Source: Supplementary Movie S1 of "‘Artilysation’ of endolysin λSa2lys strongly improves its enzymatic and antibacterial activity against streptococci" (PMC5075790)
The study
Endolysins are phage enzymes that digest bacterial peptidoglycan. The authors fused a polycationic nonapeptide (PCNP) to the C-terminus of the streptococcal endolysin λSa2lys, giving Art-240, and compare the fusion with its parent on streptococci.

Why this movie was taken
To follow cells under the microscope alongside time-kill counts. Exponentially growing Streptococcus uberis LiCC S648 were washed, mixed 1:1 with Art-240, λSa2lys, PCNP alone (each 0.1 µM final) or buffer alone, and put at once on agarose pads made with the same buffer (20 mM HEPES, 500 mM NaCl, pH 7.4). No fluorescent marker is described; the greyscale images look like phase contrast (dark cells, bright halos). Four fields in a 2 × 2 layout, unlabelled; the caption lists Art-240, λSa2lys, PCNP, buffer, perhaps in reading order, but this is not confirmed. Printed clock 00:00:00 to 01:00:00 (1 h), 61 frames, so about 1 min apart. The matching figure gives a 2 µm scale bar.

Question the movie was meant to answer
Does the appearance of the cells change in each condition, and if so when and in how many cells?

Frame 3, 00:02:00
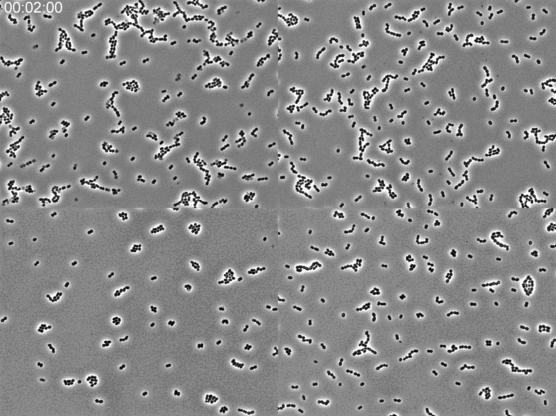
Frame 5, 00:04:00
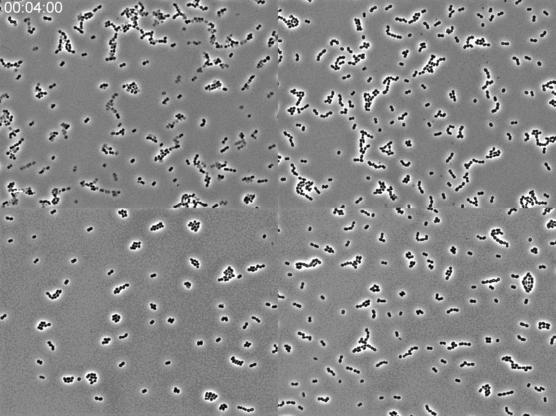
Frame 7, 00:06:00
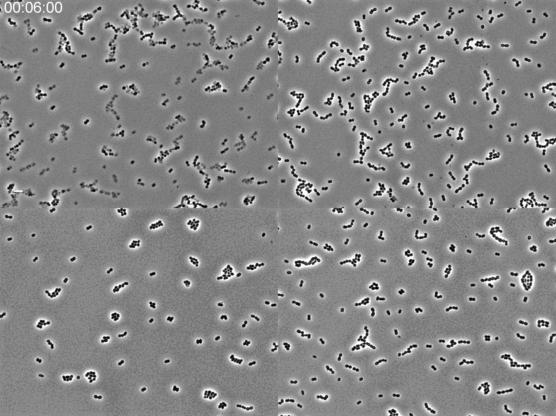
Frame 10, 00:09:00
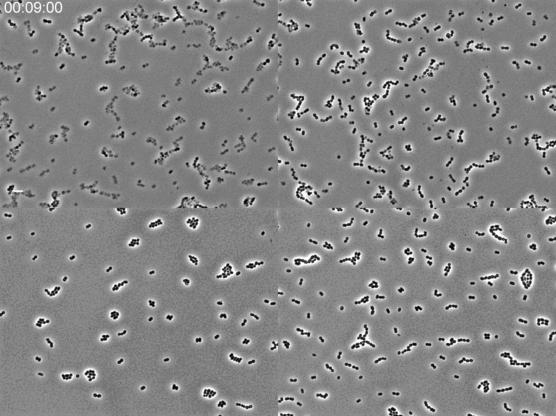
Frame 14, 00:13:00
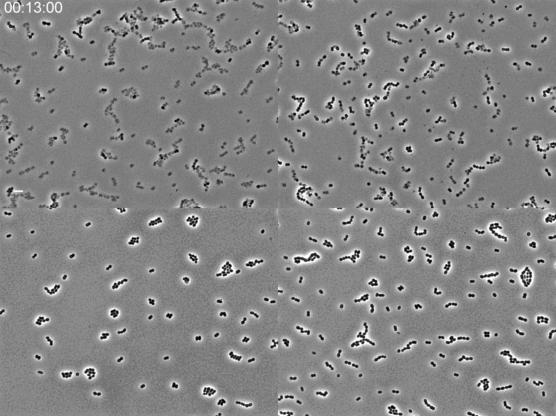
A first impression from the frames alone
The early part of the slower lysis curve is roughly a threefold-stretched copy of the faster one, but the late part is not. From the pale fractions in the notes, upper-left cells start at about 1 min, reach a third at 4 and half at 6. Upper-right cells start at about 3-4 min, reach a third at 13 and half at 19. All three ratios are near 3, as expected if the same wall-cutting process simply runs slower. The stretch then breaks: upper left is two thirds pale at 9 min, while upper right needs until about 43 min, and it is only about 70% pale at the hour. Slower cutting alone therefore does not seem enough. Late in the upper-right field something else probably limits lysis, such as enzyme trapped on ghosts, lost activity, or a subpopulation with tougher walls that the faster enzyme can still breach. The field assignment to Art-240 and the parent is unconfirmed, and the delay between mixing and clock zero is unknown.

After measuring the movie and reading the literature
Slower lysis curve is not simply the faster stretched
In one field per enzyme, cells given the parent enzyme burst roughly three times later than cells given the boosted enzyme through mid-course, but lysis then slows sharply in both fields, and the parent field ends about 7 to 15 percentage points below a simple stretched copy.

Endolysins cut the wall until turgor bursts the cell, which turns pale in phase contrast. The claim was that the parent's curve (upper right) starts as a threefold stretch of the fusion's (upper left) and then departs from it.

First, the limits. There is one field per enzyme and no other movie. Random halves of a single field can miss each other by about 14 points in the same test. No enzyme was added late and no dose was varied, so the cause is untested.

What is seen: by one hour 208 of 249 upper-left and 165 of 253 upper-right cells are pale, against 0 of 232 controls. A two-group fit of final contrast puts the fractions nearer 88% and 72%. Upper left reaches one third at 5 min and half at 8; upper right at 15 and 24. The ratio is 3.0-3.1 in mid-curve but 4.4 at the first tenth, and up to 5.3 at half with a stricter threshold. So 'threefold' describes the middle, not the whole early part.

The late break is present in these two fields: the early stretch overpredicts the slow field by 12 points at 60 min (3-21 by clump resampling), 7-15 across thresholds, and a free clock offset does not mend it.

The reading needs changing. The fast field stalls too; its lysis hazard drops about sixfold by 20-30 min. One speed factor with enzyme action fading over tens of minutes can therefore reproduce the break with no difference in cells. A lower ceiling for the parent fits as well with a lag, and better without one at two of three thresholds. The curves do not settle it. The paper's suspension data lean towards a pad limit: the same strain loses about 2.2 log to the parent in an hour, leaving little room for a quarter or more of parent-proof cells, though dark cells here may already be dead. The flat parent dose plot leans the other way. Survivors clustering beside survivors suggests local exposure contributes.

The paper states faster, more complete lysis, and its bulk slopes for this strain differ 1.9-2.8-fold by eye. It shows no per-cell curve that I found. Trapping of endolysins on wall remnants is known for other enzymes and is only an inference here.

This is a modest quantification of a published contrast. Fresh parent enzyme at 30 min on replicate pads would separate fading from refractory walls.

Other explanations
1. Cells refractory to the parent but open to the fusion. For: ceiling model rms 0.023-0.028 (with lag 0.009-0.013), better than fading without lag in most resamples at two of three thresholds; Fig 7 plateau. Against: about 99% kill of this strain in suspension; UL leaves about 12-16% intact too. 25%.
2. Uneven exposure or field-to-field differences. For: within-field halves differ by up to about 14 points; survivors sit beside survivors (same state 0.71 vs 0.55 by chance in UR, 0.87 vs 0.73 in UL); UR survival is 18-49% across x; biggest clumps keep more (53% UR, n=15; 30% UL, n=57). Against: isolated UR cells also survive more (38% of 50 vs 11% of 36 in UL); lysis time does not follow clump size (rho -0.06, 0.08); neighbours in other clumps do not agree in UR, weakly do in UL (rho 0.19). Not excluded.
3. Unknown mixing delay alone. Free offset leaves the break. Unlikely.
4. Same wall variation cut at a constant slower rate, the pure stretch. Residual below zero in 99-100% of resamples; survives only if fields differ by chance.
5. Scoring or focus artefact. Controls stay at 0-2% up to threshold 0.80 but reach 4-6% at 0.85 and 13-17% at 0.90; the break stays at 7-15 points throughout. Thresholds move the ratio, not the sign of the break.

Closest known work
PMC5075790 (opened): same movie; already says faster and more complete lysis and plots a two- to three-fold bulk rate difference for this strain. Left as new: per-cell curves, the failed one-factor stretch in this pair of fields, and the stall in the fast field.
PMC9045149 (opened in passages): binding domain holds a C. difficile endolysin on lysed wall remnants and limits a second round of lysis. Same idea as trapping; other enzyme, no single-cell curves.
PMC8144678 (opened in passages): LysM domain of streptococcal PlySK1249 limits spread through agar with dead cells. Same idea; other enzyme.
PMC8575126, PMC12836826, PMC10714810 (not opened; abstract openings): lysis assays and lysin time-lapse; not tested as precedents.

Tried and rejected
Clock offset alone and clump size as main cause. Edge losses: UL 0.835, UR 0.652 after removing them. Absolute thresholds 60-65 count up to 17% of UL as pale at time zero, so relative ones are primary. Whole-image contrast, each field normalised to its own end, gives half-times 4.6 vs 10.1 min, ratio 2.2 falling to 1.6 at the tail: this goes against a fixed '3' and, because it removes the ceiling, shows no late lengthening. The single-cell fade-duration measure disagreed with threshold times and is not used. Montages were small and not blind.

